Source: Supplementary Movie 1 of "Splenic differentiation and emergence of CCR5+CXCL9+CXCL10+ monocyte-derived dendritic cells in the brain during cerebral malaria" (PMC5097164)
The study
The authors infect mice with Plasmodium berghei ANKA (PbA), a model of cerebral malaria, and study monocyte-derived dendritic cells (MO-DCs) in spleen and brain, including the part played by the chemokine receptor CCR5.

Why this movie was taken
It is the wild-type cells into wild-type host case in a set of cell transfers that also uses CCR5-/- mice. A MO-DC-enriched population (CD11b+ CD11c+, about 75-85% pure) from spleens of PbA-infected C57BL/6 mice, day 5, was labelled with CFSE (green) and injected intravenously, one million cells, into a PbA-infected wild-type mouse at day 5. PE-coupled anti-CD31 (red) marks blood vessel endothelium. Single-panel intravital confocal view of the live, anaesthetised mouse through a cranial window over the parietal cortex, dura intact, 20x objective. Caption: 15-30 min after transfer (main text: 15-60 min). The printed clock is not clearly legible; frame interval and scale are not given for the movie.

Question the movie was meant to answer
Are transferred wild-type cells seen in the brain of an infected wild-type mouse, and if so, where are they relative to the vessels and how do they behave?

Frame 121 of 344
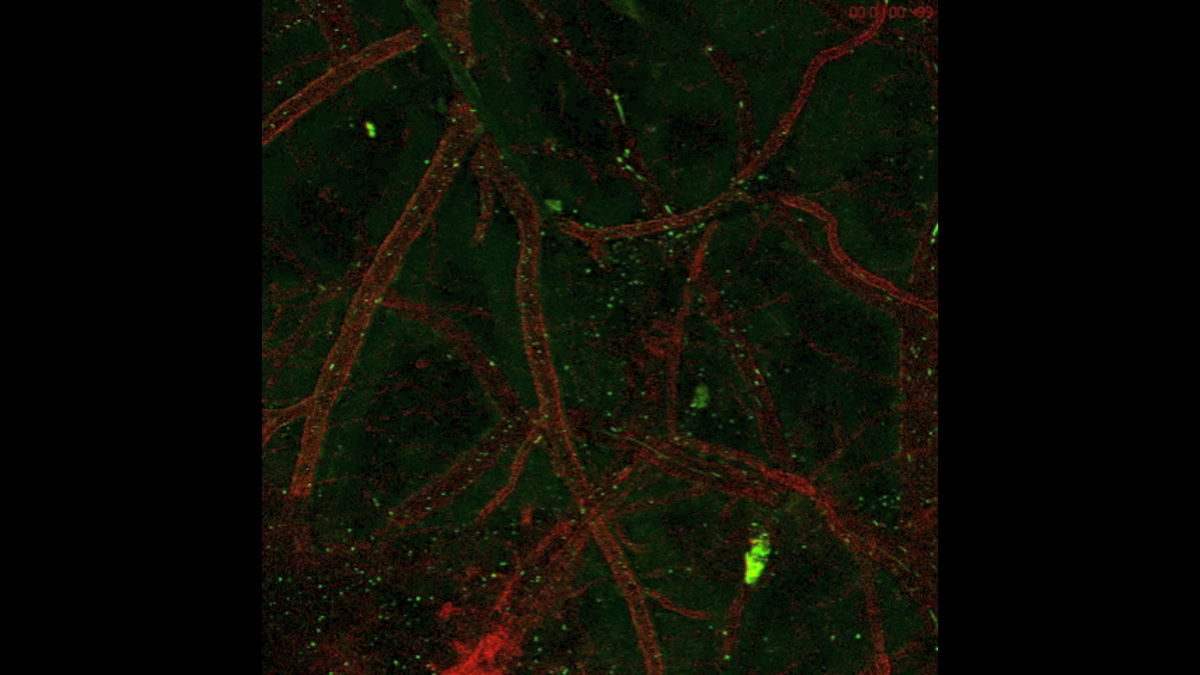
These are the surface vessels of the parietal cortex in a mouse with day 5 PbA infection, seen through intact dura. Anti-CD31 outlines the endothelium of branching pial vessels, with finer branches between them. This lining normally keeps blood leukocytes out of the brain: tight junctions seal it, and resting endothelium offers little adhesion. In PbA infection, other work shows that inflamed endothelium raises adhesion molecules and chemokines, so passing leukocytes can roll, arrest and sometimes cross. The experiment asks whether CFSE-labelled splenic MO-DCs, with CCR5 intact in both donor and host, reach these vessels and stop there.

CFSE-positive bodies have already reached the cortical circulation. Many lie within or along CD31-lined vessels, and several appear as streaks parallel to the vessel axis, probably cells carried by blood during the scan. Compact spots might be slower or arrested cells, which one frame cannot settle. Others lie between clearly outlined vessels; these could be in poorly labelled capillaries, in meninges above, or outside vessels, so they do not yet show extravasation. The large, very bright mass is far bigger than the single spots, perhaps a cell aggregate or autofluorescent material. The dense CD31 patch might be antibody accumulation or leakage.

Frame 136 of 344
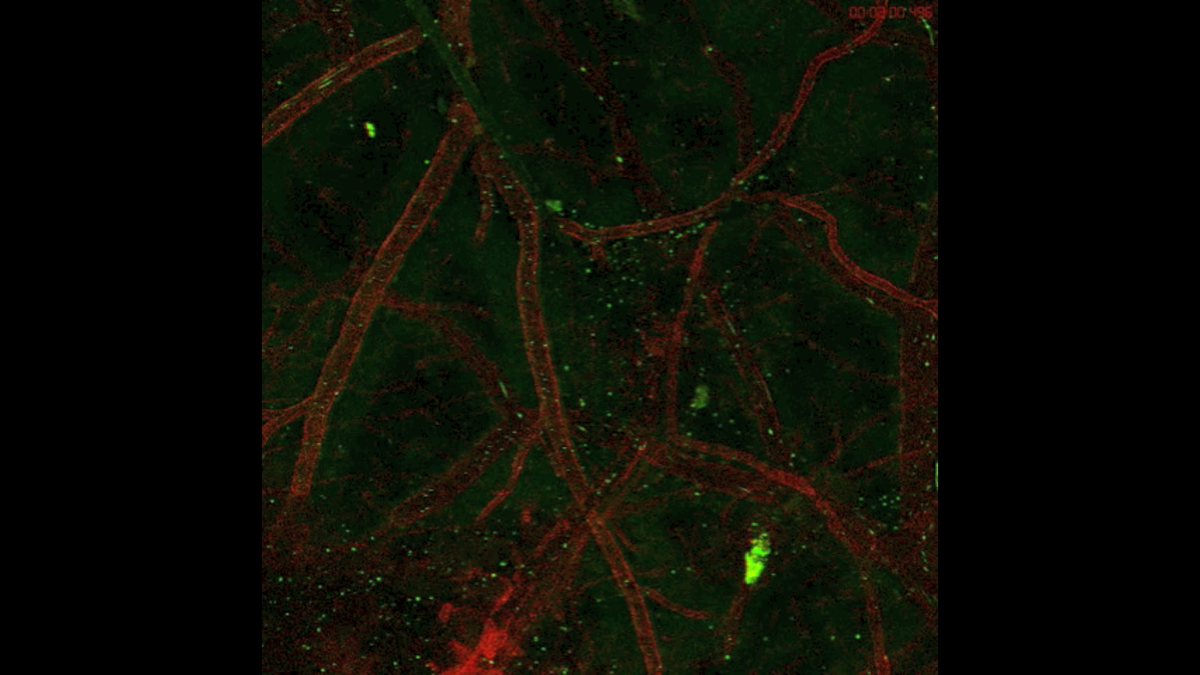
The CFSE-labelled cells now separate into a circulating group and a stationary one. In the faint vessel running down to the horizontal branch, most of the earlier chain of cells and streaks has gone. One compact body remains at nearly the same site along the vessel, while new streaks appear in other vessels. This fits cells carried by blood past a possibly arrested neighbour, which might be held by integrins on inflamed endothelium. Another cell could also have passed through that spot, so firm adhesion needs to persist over more frames.

Many CFSE-positive bodies between the outlined vessels, including those below the horizontal branch, keep their positions relative to one another. That argues against free flow in poorly labelled capillaries. They may be lodged in small vessels, resident in the meninges or tissue, or simply autofluorescent. None is seen crossing a vessel wall, so extravasation remains unproven. The large bright mass is also fixed, and the CD31 outlines give no sign of vessel remodelling.

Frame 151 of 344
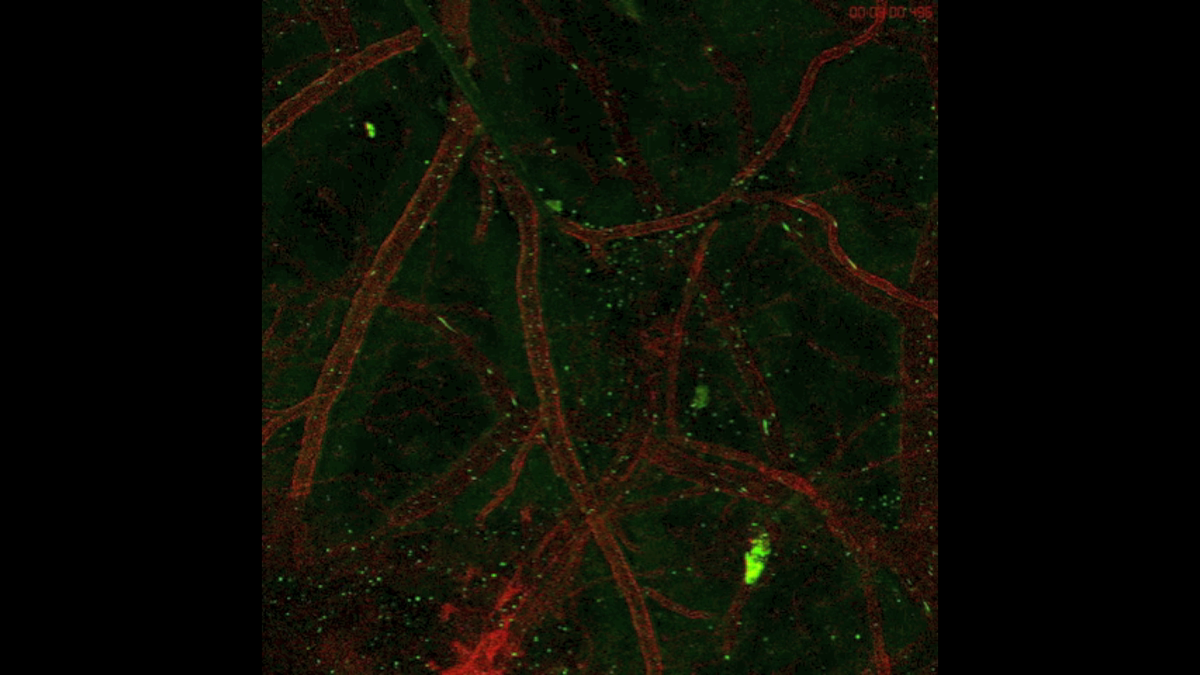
Blood flow keeps exchanging the CFSE-labelled cells inside the vessels, while another set stays put. New paired streaks run along the curved branch on the right, and another appears in the thin vessel joining the long central vessel from the left. Each lies parallel to its vessel wall, as expected of cells carried quickly through the lumen. Only one new scan is evident here, so neither speed nor flow direction can be read.

The arrest candidate has become stronger. The compact body in the faint upper central vessel, which runs down to the horizontal branch, holds its site near one wall for a third scan. It looks drawn out only because a second, dimmer body now lies against it, so either two cells are caught there or one is passing the other. The bright elongated body in the faint vessel descending on the right is a different cell, probably in transit. The scattered bodies below the horizontal branch also persist, but still do not demonstrate extravasation. New spots beside the dense CD31 patch probably mark cells in an underlying vessel; its altered outline could reflect a small focal shift rather than endothelial change.

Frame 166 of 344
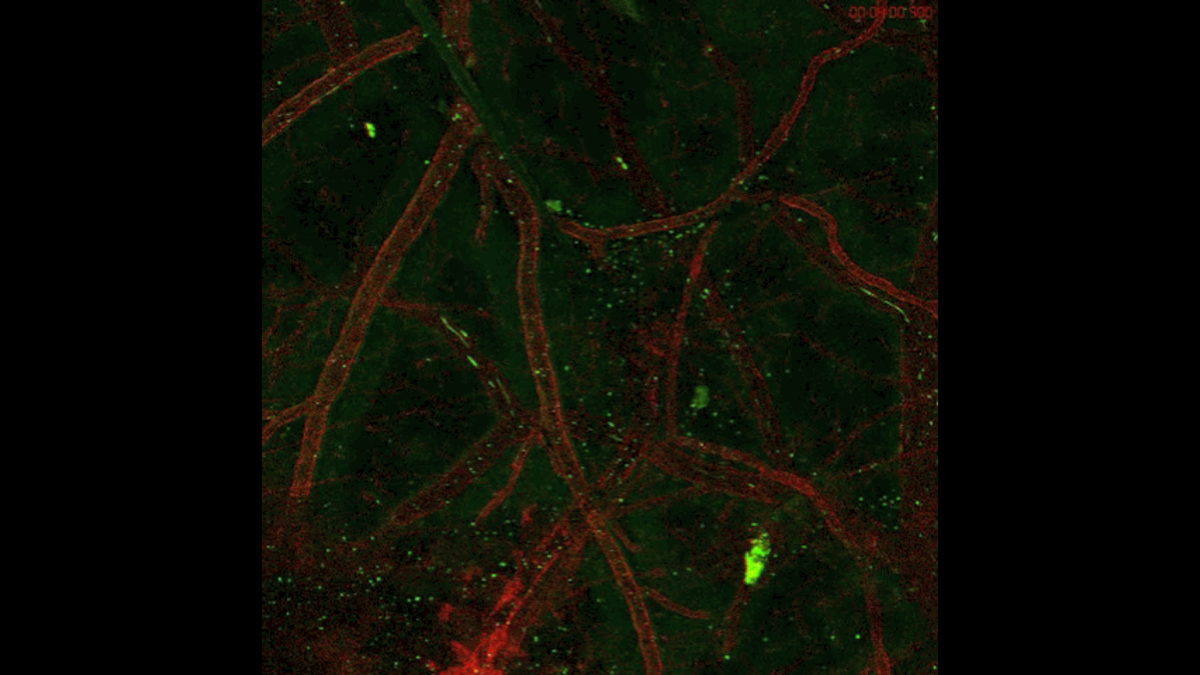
Flow is still replacing the CFSE-labelled cells in the lumens, and sustained arrest looks rare in the outlined vessels. The thin vessel joining the central one from the left now carries several streaks along its axis where there were only a few before, so it is repeatedly receiving cells. On the right, the streaks in the curved branch have gone and new long ones lie along the neighbouring vessel edge. These need not be the same cells.

The elongated body in the faint descending vessel has disappeared, so it was not a durably adherent cell; bodies now seen higher in that vessel are probably new arrivals. The compact body in the faint upper central vessel remains, strengthening the case for integrin-mediated adhesion, although autofluorescence could also stay fixed.

Beside the dense CD31 patch, most spots have changed while a narrow vessel has become clearer, supporting intravascular traffic seen through a slight focal shift. Several bodies in the surrounding area keep their places, but none is seen crossing endothelium.

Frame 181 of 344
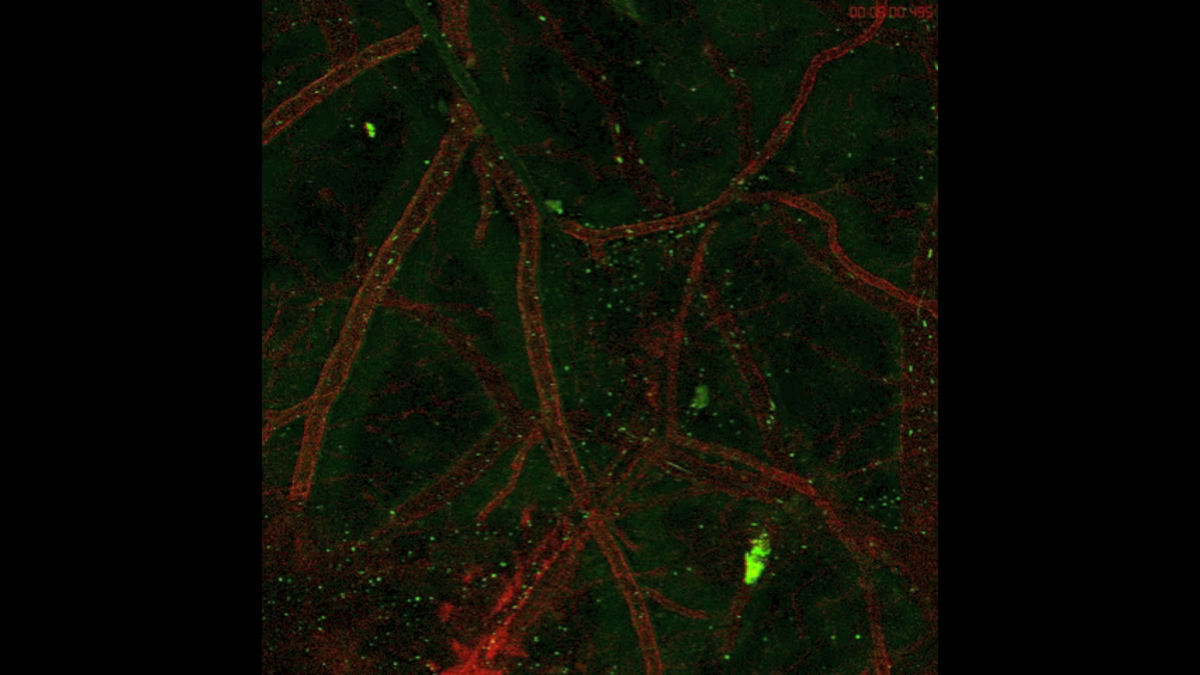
Most CFSE-labelled cells in the outlined vessels still behave as passing blood cells. The thin vessel joining the central one from the left has lost all its streaks, and the long pair along the right-hand vessel edge has gone. A new streak lies near the start of the lower-right branch, and bright bodies have appeared in the large left vessel. Each scan therefore samples mostly different circulating cells, and the emptied vessel retained none of them visibly.

The adhesion case for the upper central vessel survives a useful test. The cell that lay against the compact body has gone, and a separate spot now lies across the lumen, perhaps that cell moved on or another arriving. The compact body itself keeps its site and its brightness for a fifth scan, so whatever holds it did not hold its neighbour. New bodies in the faint vessel descending on the right could be slower cells, but need to persist.

Several bodies beside the dense CD31 patch also keep almost exactly their positions. Lodging in small vessels, residence in meninges or tissue, and autofluorescence all remain possible; no wall crossing is seen.

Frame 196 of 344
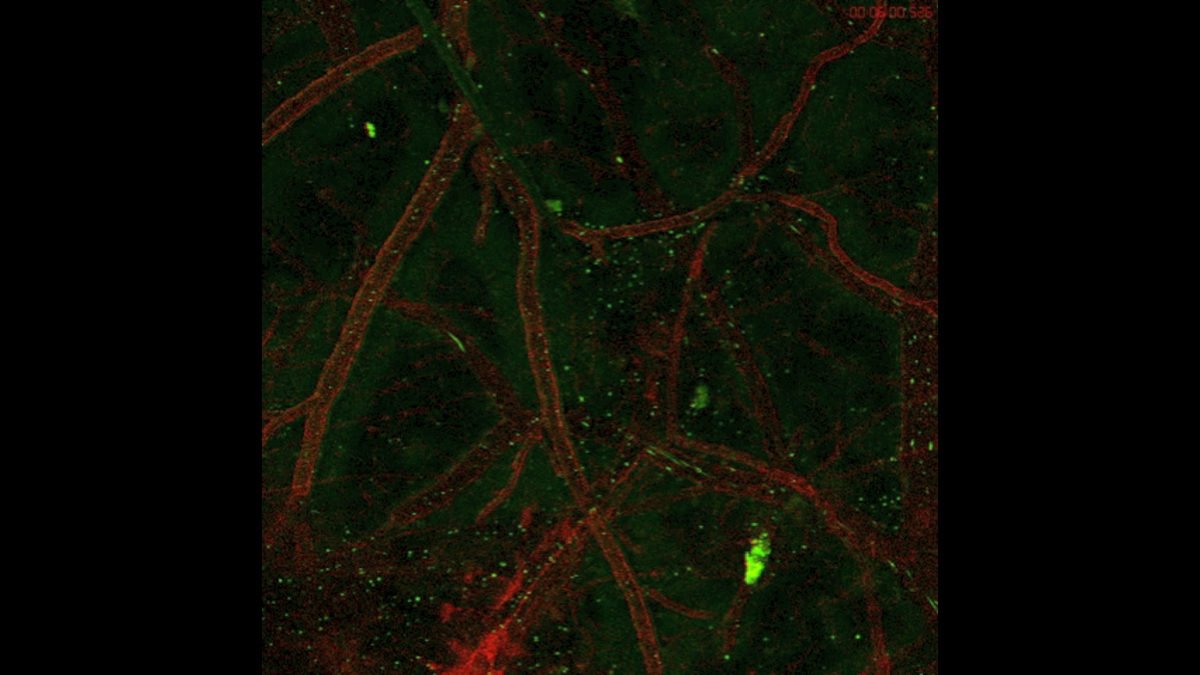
Flow still delivers CFSE-labelled cells in changing numbers, and most leave the outlined vessels before the next scan. Several parallel streaks now fill the start of the lower-right branch, where there were only one or two, as expected if a small group of cells is carried along the lumen together. A long streak also runs along the thin vessel feeding the central one from the left, which had looked empty. The bright bodies in the large left vessel have gone, and so have those in the faint vessel descending on the right, so neither gives evidence of lasting adhesion.

The upper central vessel points the other way: its compact body keeps its place for a sixth scan while the spot across the lumen has disappeared. The case for arrest therefore grows, although autofluorescence would also stay fixed. Several bodies beside the dense CD31 patch hold their pattern while spots in the adjacent narrow vessel change, so the immobile set is distinct from the flowing one. Its location relative to endothelium remains unresolved, and no cell is seen crossing a wall.

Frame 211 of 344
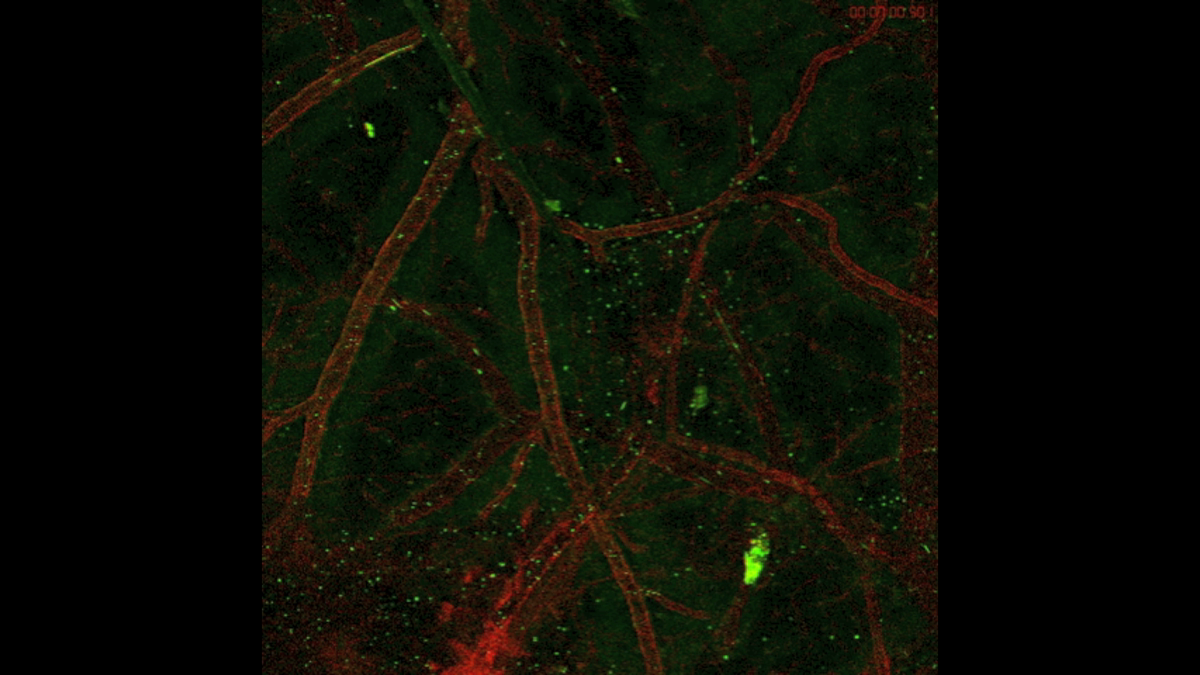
Most CFSE-labelled cells still pass through, and the timing now makes the few stationary bodies more informative. The printed clock seems to advance about one minute between scans, ample time for blood-borne cells to cross this field. The group in the lower-right branch has accordingly gone except for a short streak. New streaks lie in the upper-left vessel and the faint vessel descending on the right, and spots have entered a small side branch of the lower central vessel.

The body in the upper central vessel again holds its place. In other vascular beds, a leukocyte stationary for about 30 seconds is usually counted as adherent, so this one fits if it is the same CFSE-positive cell, but minute sampling cannot exclude replacement and autofluorescence remains possible.

Several bodies beside the dense CD31 patch also show no clear displacement, whereas crawling monocytes elsewhere move roughly a cell length per minute. They may be lodged or resident; no wall crossing is visible.

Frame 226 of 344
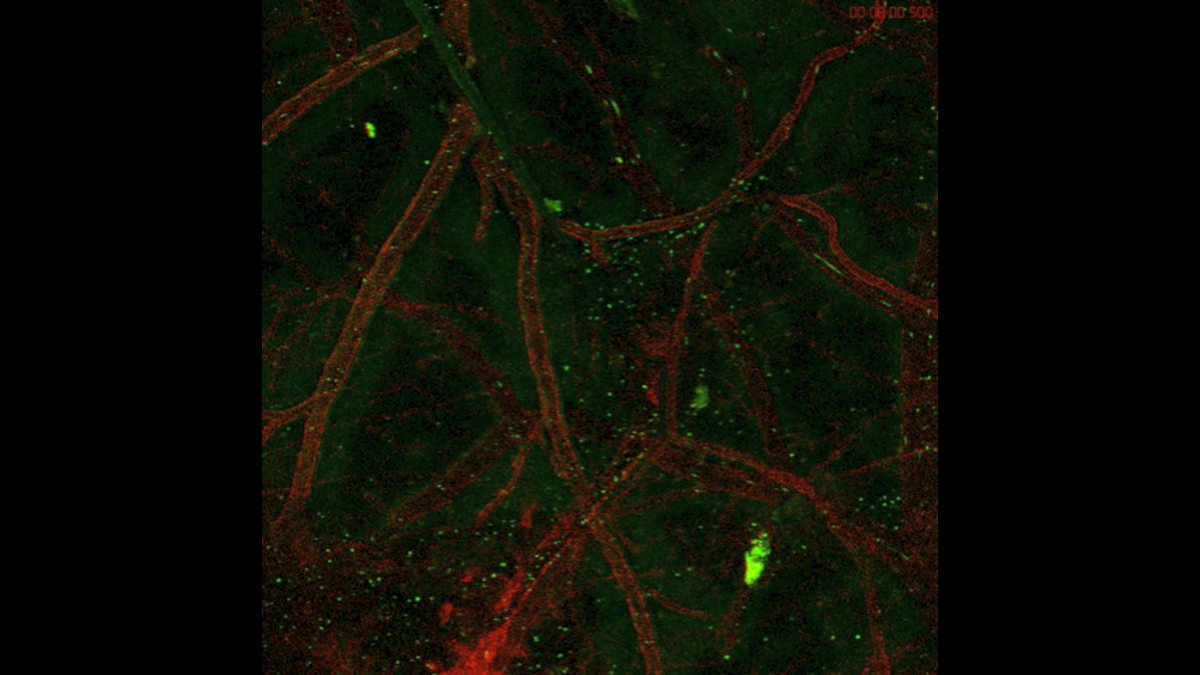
Blood flow still runs through the vessel holding the best arrest candidate, so stalled flow is an unlikely reason for its immobility. In the upper central vessel, that compact body keeps its place for an eighth consecutive scan, seven minutes by the clock, while new elongated bodies appear elsewhere along the same lumen. This favours a CFSE-positive cell held on the wall, probably by integrins binding inflamed endothelium, although autofluorescence is not excluded.

Elsewhere, circulating cells turn over as before. The thin vessel feeding the central one and the small side branch have lost their streaks, and the upper-left vessel keeps only short ones, while a long streak and a shorter one lie beside the curved right-hand branch.

Many bodies beside the dense CD31 patch remain fixed, but an elongated body between outlined vessels has disappeared. Bodies there are therefore not all immobile; this one may have been moving through a poorly labelled small vessel. A new spot overlapping the CD31 patch could be a cell in or beneath it; no wall crossing is seen.

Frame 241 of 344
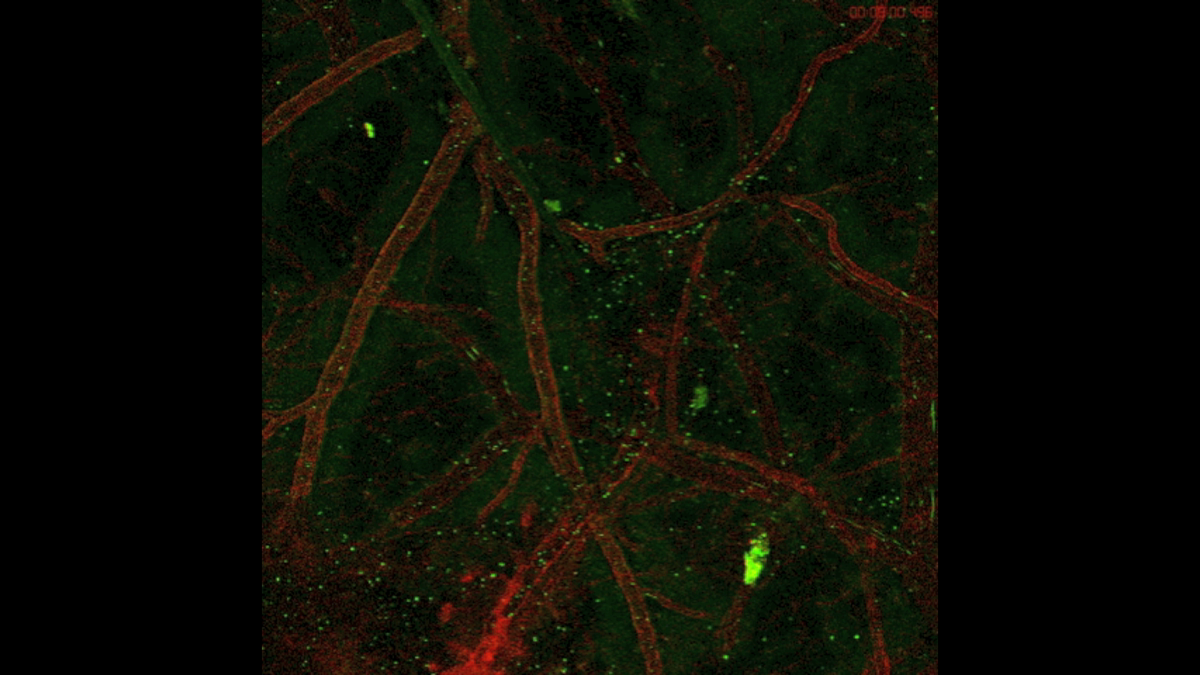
The arrest candidate in the upper central vessel has outlasted another exchange of circulating cells. The compact CFSE-positive body is still at its site, a ninth scan spanning eight minutes, while the elongated bodies that lay in the same lumen have gone and thin streaks now pass beside it. Flow has evidently not dislodged it, which favours firm adhesion, though replacement or autofluorescence could still explain a fixed signal.

Delivery has shifted among vessels again. Paired streaks are back in the thin vessel feeding the central one, and long streaks lie in the large vessel at the right margin. A cluster of bright spots now occupies the upper part of the faint broad branch running down and left from the central vessel, which held fewer in the last scan. These short spots might be slower cells, or cells newly brought into focus, and must persist to suggest retention.

Beside the dense CD31 patch, the scattered bodies keep their pattern while spots in the narrow vessel have rearranged. The spot overlapping the patch is gone, so it was probably passing through or lost from focus. No cell is seen crossing endothelium.

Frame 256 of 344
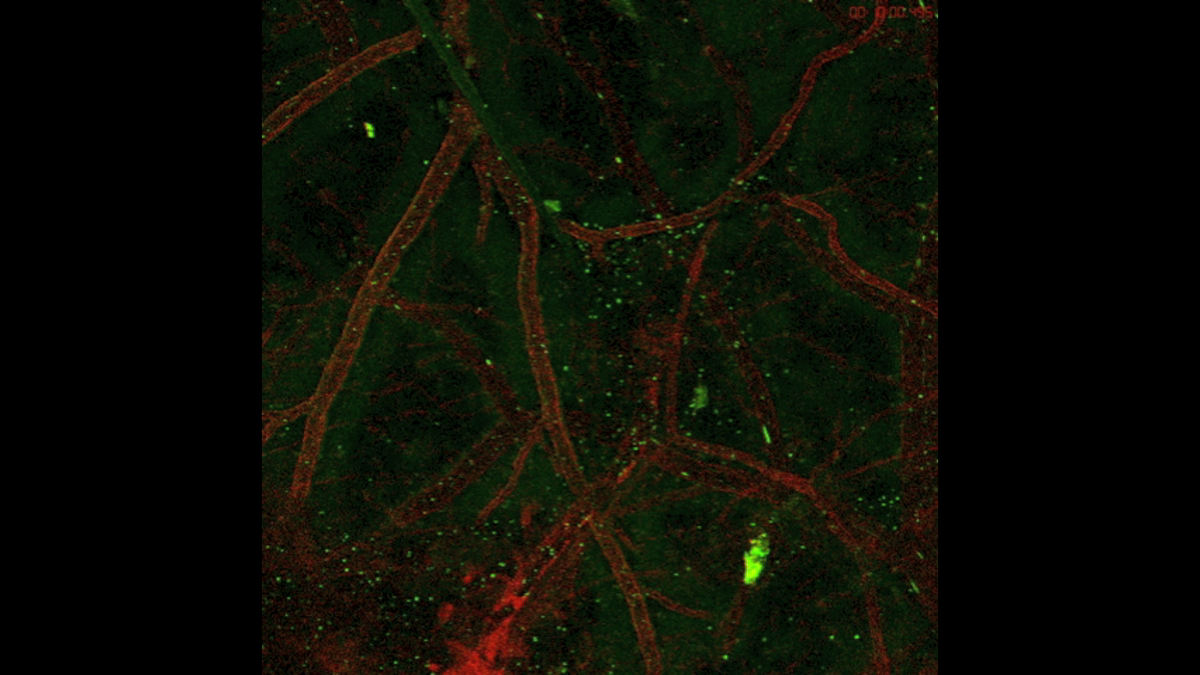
Most of the CFSE-labelled cells are still travelling with the blood. The faint broad branch off the central vessel has lost the bright cluster near its upper end, so those cells were mainly passing through or briefly in focus, not retained. The paired streaks in the thin feeding vessel and those at the right margin have also gone, while a new bright streak lies along the faint vessel descending on the right.

The compact body in the upper central vessel remains for a tenth scan, nine minutes by the clock. Firm adhesion is still the best reading, though a persistent autofluorescent body would look the same.

The dense CD31 signal has changed outline and now shows a gap, while many bodies beside it hold their positions. My focal-shift explanation is therefore less sufficient: unbound antibody, or CD31-bearing platelets and leukocytes, might be moving there. Nothing shows an endothelial breach or a cell crossing the wall.

